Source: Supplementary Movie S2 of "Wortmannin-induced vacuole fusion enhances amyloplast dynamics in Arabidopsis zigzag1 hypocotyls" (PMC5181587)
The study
The authors use live-cell imaging of Arabidopsis seedlings to examine how the vacuole relates to amyloplasts (the starch-filled organelles used in gravity sensing) and to shoot gravitropism. They compare wild type with zig-1, a mutant allele of VTI11, which encodes a SNARE protein involved in vacuole fusion. Earlier work reported that zig-1 cells have multiple vacuoles instead of one large central vacuole.

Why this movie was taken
It is part of a check on other endomembrane organelles in the mutant. It shows hypocotyl cells of a 3-day-old, dark-grown zig-1 seedling expressing mCherry-HDEL (red), a marker for the endoplasmic reticulum (ER). Vacuoles are not labelled. Single panel, confocal microscopy, one image every 5 s; the printed clock runs from 0 to 195 s (40 frames). A companion movie shows the same marker in Col-0 wild type. No drug treatment is stated for this movie. No scale bar is given, and the depth of the optical section is not stated.

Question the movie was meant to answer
How is the ER arranged in zig-1 hypocotyl cells, and how does it behave over time?

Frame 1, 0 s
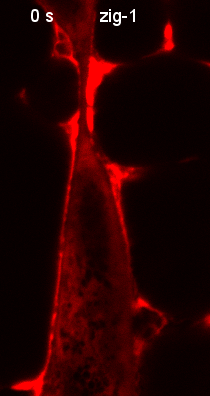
These are elongating cells of an etiolated hypocotyl, each normally dominated by vacuole, with the ER confined to a thin layer of cortical cytoplasm and to strands crossing the cell interior. mCherry-HDEL is retained in the ER lumen, so it reports where ER lies. In other plant cells, some ER persists while the rest is remodelled within seconds, largely by myosin motors on actin [PMC4033215]. VTI11 is a SNARE for vacuole fusion; zig-1 cells are reported to have fragmented vacuoles [PMC9445043]. The movie asks whether the ER is also disturbed, in arrangement or motion.

At the start, the tapering middle cell appears to be cut near its surface: its ER forms a diffuse, sheet-like layer with small dark gaps, probably organelles or openings in the network. About fifteen rounded gaps pack tightly together at the wide end of the view, more like an organelle cluster than random openings. In flanking cells, ER lines the edges and fills wedges between large, rounded unlabelled spaces, presumably vacuoles; strands run out from the wedges. That fits multiple vacuoles, but ordinary transvacuolar strands could look similar. A small compartment beside the middle cell is already divided by ER into several dark rounded spaces, which could be small vacuoles or plastids. The brightest elongated patches may be thick cytoplasm or ER bodies, the rod- or spindle-shaped ER stores of Arabidopsis seedlings [PMC3947992]. One frame cannot show motion.

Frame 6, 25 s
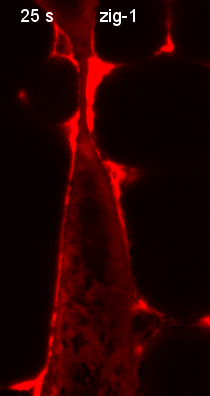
The ER in these zig-1 cells is being actively remodelled while the layout of the cells holds still. In the middle cell's cortical layer, the dark gaps shift, merge and change shape from one 5 s image to the next, and a narrow slit lengthens between 10 and 20 s and is breaking up by 25 s. Such reshuffling fits actin-myosin movement of the ER and of organelles pushing through it, although neither is labelled. The packed group of rounded gaps stays in place while its members shuffle.

In the upper right neighbour, the elongated ER mass on a strand shrinks within about 15 s, leaving a compact wedge where the strands meet. ER has probably streamed along the strand, or a discrete body has left the optical section. Lower down, a faint ER fragment slides along the line between two large spaces, away from the middle cell, and is gone by 20 s: directed transport through what is probably a thin film of cytoplasm between vacuoles. ER around the small compartment beside the middle cell thins and breaks up along its outer edge.

The main wedges and the outlines of the large unlabelled spaces barely move, so presumed vacuole shape changes much more slowly than the ER here.

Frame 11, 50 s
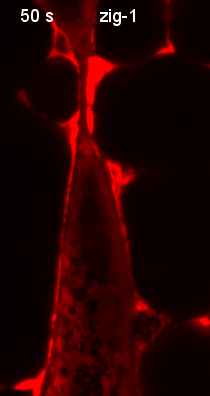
The ER keeps reshaping its cortical network in this zig-1 cell, with no sign of stalling. Around 40 s, slanting slits open through the middle cell's ER layer. Within 5-10 s the upper slit is lost and the lower one becomes a slanting chain of rounded gaps, while one larger gap appears and persists to 50 s. Gaps that line up and then round off fit organelles moving along actin tracks and parting the ER, although sheet-to-tubule remodelling could look the same.

In the small compartment on the middle cell's flank, the ER strands that have divided the interior since the start shift, so the rounded spaces change shape but stay separate. This makes a single nucleus less likely and a cluster of small vacuoles or plastids more plausible. The wedge above it along the same flank opens into a looped, branched form, and ER in the upper right wedge spreads along a strand, probably by streaming.

The spindle-shaped mass beside the narrow neck stays put and separates more clearly from its wedge, as an ER body might. The large presumed vacuoles hold their outlines.

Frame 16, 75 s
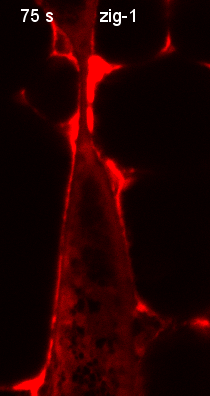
The ER in this zig-1 cell remodels at two speeds: most of the middle cell's cortical network turns over within 5-10 s, while a few sites hold. Along one side, slanting slits give way by 65-70 s to a cluster of round gaps, and by 75 s continuous ER has refilled much of that patch. The larger gap noted earlier stays in place throughout, with smaller gaps collecting beside it, and a second larger gap settles lower down from about 60 s. They may mark slow organelles, such as plastids, or a vacuole pressed against the cortex; the fleeting gaps are more likely moving organelles or transient openings in the ER.

The looped wedge on the flank closes between about 60 and 70 s into a compact mass with ER drawn along the cell edge, so its loop was a temporary arrangement. The upper right wedge also retracts from its side strand and shrinks. Strands inside the small compartment blur by 75 s without being lost, perhaps by partly leaving the optical section. The spindle-shaped mass and the large presumed vacuoles hardly change.

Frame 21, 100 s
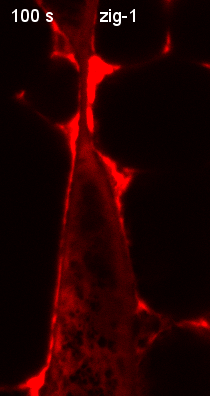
The zig-1 ER continues to remodel locally, and some arrangements lost earlier now return. In the middle cell's cortical layer, round gaps along one side regroup every 5-10 s, while a slanting slit above them, open by 80 s, lasts until about 100 s. Slits therefore do not always round off quickly; this one may mark a slower actin-aligned organelle or a stable edge of an ER sheet. One of two larger gaps side by side is lost by 80 s and the other, present since 40 s, fades from 85 s as ER fills in, or as the organelle behind it moves deeper. Another, lower down, persists throughout.

In the small compartment, ER separates the rounded spaces more sharply by 95-100 s and thickens along the outer edge, so the earlier blurring was temporary. The ER strand facing it extends closer, and the flank wedge spreads along the cell edge, probably by streaming. In the upper right neighbour, the wedge dwindles to a thin remnant by 80 s and stays small, so ER has drained from this junction or left the section. The large presumed vacuoles and the spindle-shaped mass stay put.

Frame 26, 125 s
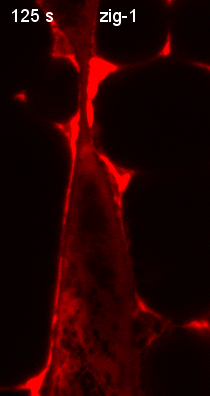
The ER in this zig-1 cell goes on remodelling, and now even long-lived features change. In the middle cell's cortical layer, the larger lower gap that had persisted since about 60 s stretches at 105 s and loses its identity in a slanting chain of smaller gaps. A slow organelle moving off, or a group of organelles spreading out, is more likely than a vacuole fixed against the cortex. The slanting slit higher up closes by about 115 s as ER fills that side; ER there thickens into a brighter patch, and by 125 s an oblique ER strand runs down between gap clusters. Matching slants suggest actin tracks, though actin is unlabelled.

The spindle-shaped mass beside the neck is not fixed after all: from about 115 s it slides about a fifth of its length while keeping its shape, as the wedge's tail shortens. This favours a discrete ER body carried by streaming, though dense ER remains possible.

The flank wedge draws out along the small compartment, whose outer ER edge thins and breaks again. In the upper right neighbour, ER refills the shrunken wedge at 125 s. The large presumed vacuoles keep their outlines.

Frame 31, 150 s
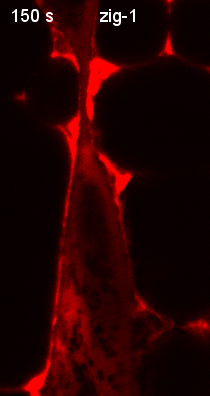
The zig-1 ER keeps turning over while some of its gaps and sheets settle into longer-lived forms. In the middle cell's cortex, part of the slanting gap chain resolves by 130 s into a rounded gap that then holds almost still through 150 s, and a smaller gap at the edge of the dense ER patch also stays put. Each is probably an organelle that has paused, since moving organelles often stop and start in plant cells, although a stable ER opening is possible. Nearby gaps still regroup with every image. The dense patch, probably a sheet or thicker cytoplasm, sharpens, and from about 145 s ER extends from it as a band between gap clusters.

The spindle-shaped mass creeps further toward its wedge and nearly abuts it, more slowly than the gaps rearrange. The small compartment's outer ER edge becomes a continuous strand by 130-135 s, then fragments again. The large presumed vacuoles hold their outlines.

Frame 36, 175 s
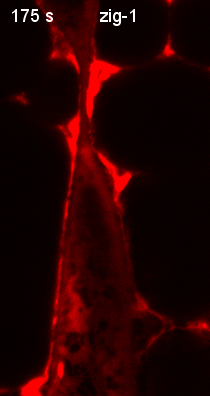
The zig-1 ER now shows fast, directed transport. A compact, spindle-shaped HDEL-filled structure enters the middle cell's imaged region at 165 s, close to its side wall, and advances toward the tapered end. Between 170 and 175 s it covers roughly its own length while staying compact, which suits an ER body carried by actin-myosin streaming. The spindle beside the neck moves far more slowly, meets its wedge by about 155-160 s, and by 175 s looks continuous with it. Its outline still narrows where they touch, and the signal there is saturated, so contact cannot be told from joining; the case for a separate ER body stays open.

In the cortex, the gaps below the dense ER patch gather by 155 s into a rosette divided by thin ER threads. It stays nearly in place to 175 s while its gaps regroup, perhaps a cluster of organelles wrapped in ER, like the packed group at the wide end, which persists and is itself splitting into smaller groups. The small gap in the patch persists, but the rounded gap that had held since 130 s breaks into a shifting group by about 165 s.

The small compartment's outer ER edge re-forms as a strand by 170-175 s. The large presumed vacuoles hold their outlines.

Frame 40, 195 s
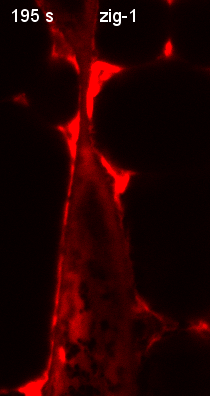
The zig-1 ER still combines rapid transport with pauses. The compact HDEL-filled spindle in the middle cell advances toward the tapered end until about 185 s, tilting slightly, then nearly halts through 195 s. Keeping its shape while moving and stopping suits an ER body on an actin track, as stop-and-go motion is typical of myosin-driven cargo in plant cells.

In the upper right neighbour, the ER wedge rounds into a compact spindle by 195 s as its strand connections fade. ER may have drawn in from the strands, or an ER body may have arrived there. The small compartment's outer edge breaks up again from 190 s.

Cortical gaps spread beyond the rosette and gather along the dense patch, where the small gap persists. The large presumed vacuoles hold their outlines. The ER therefore stays mobile in these zig-1 cells; whether its arrangement or speed is normal requires the Col-0 movie.

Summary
In these zig-1 hypocotyl cells, mCherry-HDEL shows ER in a thin cortical layer, in wedges of cytoplasm and in strands between large, rounded unlabelled spaces, presumably vacuoles. The ER remodels at several speeds. In the middle cell's cortex, gaps shift and regroup between 5 s images throughout. Two larger gaps are slower: one holds from about 40 to 85 s and then fades, another from about 60 to 105 s. A tightly packed group of rounded gaps at the wide end is present from 0 s and, regrouping and splitting, to the end. A dense, sheet-like ER patch thickens from about 100 s, is distinct by 150 s and remains at 195 s. The flank wedge loops open by 50 s and is compact by about 70 s; the upper right wedge dwindles by 80 s and refills from 125 s. The neck spindle starts moving near 115 s and meets its wedge by 155-160 s. Another compact spindle enters the middle cell at 165 s, advances until about 185 s, then nearly halts. Actin-myosin streaming probably drives these movements, but neither protein is labelled. The large vacuole-like spaces largely hold their outlines, so ER flows around a much slower framework.

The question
The movie answers this partly. Its account of behaviour is clear: zig-1 ER forms a gapped cortical layer plus wedges and strands, and stays mobile for 195 s. Frames 0, 50, 100, 150 and 195 s show the changing gaps and wedges; 165-195 s show directed transport and a pause. Nothing suggests collapsed or immobile ER. Stacked, rounded spaces in one neighbour, with little ER between them, fit the fragmented vacuoles reported for zig-1 [PMC9445043], but without a vacuole marker transvacuolar strands remain possible. The Col-0 companion also shows a remodelling cortical ER with thick strands and compact, travelling HDEL-filled bodies, so these behaviours are not peculiar to the mutant. Its network looks more open and polygonal, but it is cut closer to the cortex and its focus fades until about 100 s and is then restored. Whether arrangement or speed differs therefore needs matched depth and several cells.

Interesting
1. Compact HDEL-filled spindles move in steps (neck, 115-155 s; middle cell, 165-195 s). They may be ER bodies carried on actin; a body of similar elongated shape turns, pauses and then travels in the Col-0 movie. The neck spindle's meeting with its wedge also fits dense ER, as the signal there is saturated. Confidence is moderate. An ER-body marker such as PYK10, the *nai1* mutant and latrunculin B would test this.

2. Cortical gaps line up, cluster and sometimes persist for a minute or more, as organelles that move and pause would. Openings in ER sheets could look the same. Single gaps are about a third as long as the moving spindle; if that is an ER body up to 10 µm long [PMC3947992], plastids are possible, but there is no scale bar. Confidence is moderate for organelles, low for their type. Co-imaging plastids, mitochondria, Golgi, peroxisomes and actin would identify them.

3. The small compartment beside the middle cell is divided by ER partitions from 0 s onward, and its outer ER edge breaks and re-forms. It may be a cluster of small vacuoles or plastids wrapped in ER; amyloplasts have been described trapped between vacuoles in zig-1 hypocotyls [PMC9445043]. Focal drift could contribute. Confidence is low. Fast z-stacks with tonoplast and plastid markers, in zig-1 and Col-0, would show what it contains and whether it is mutant-specific.

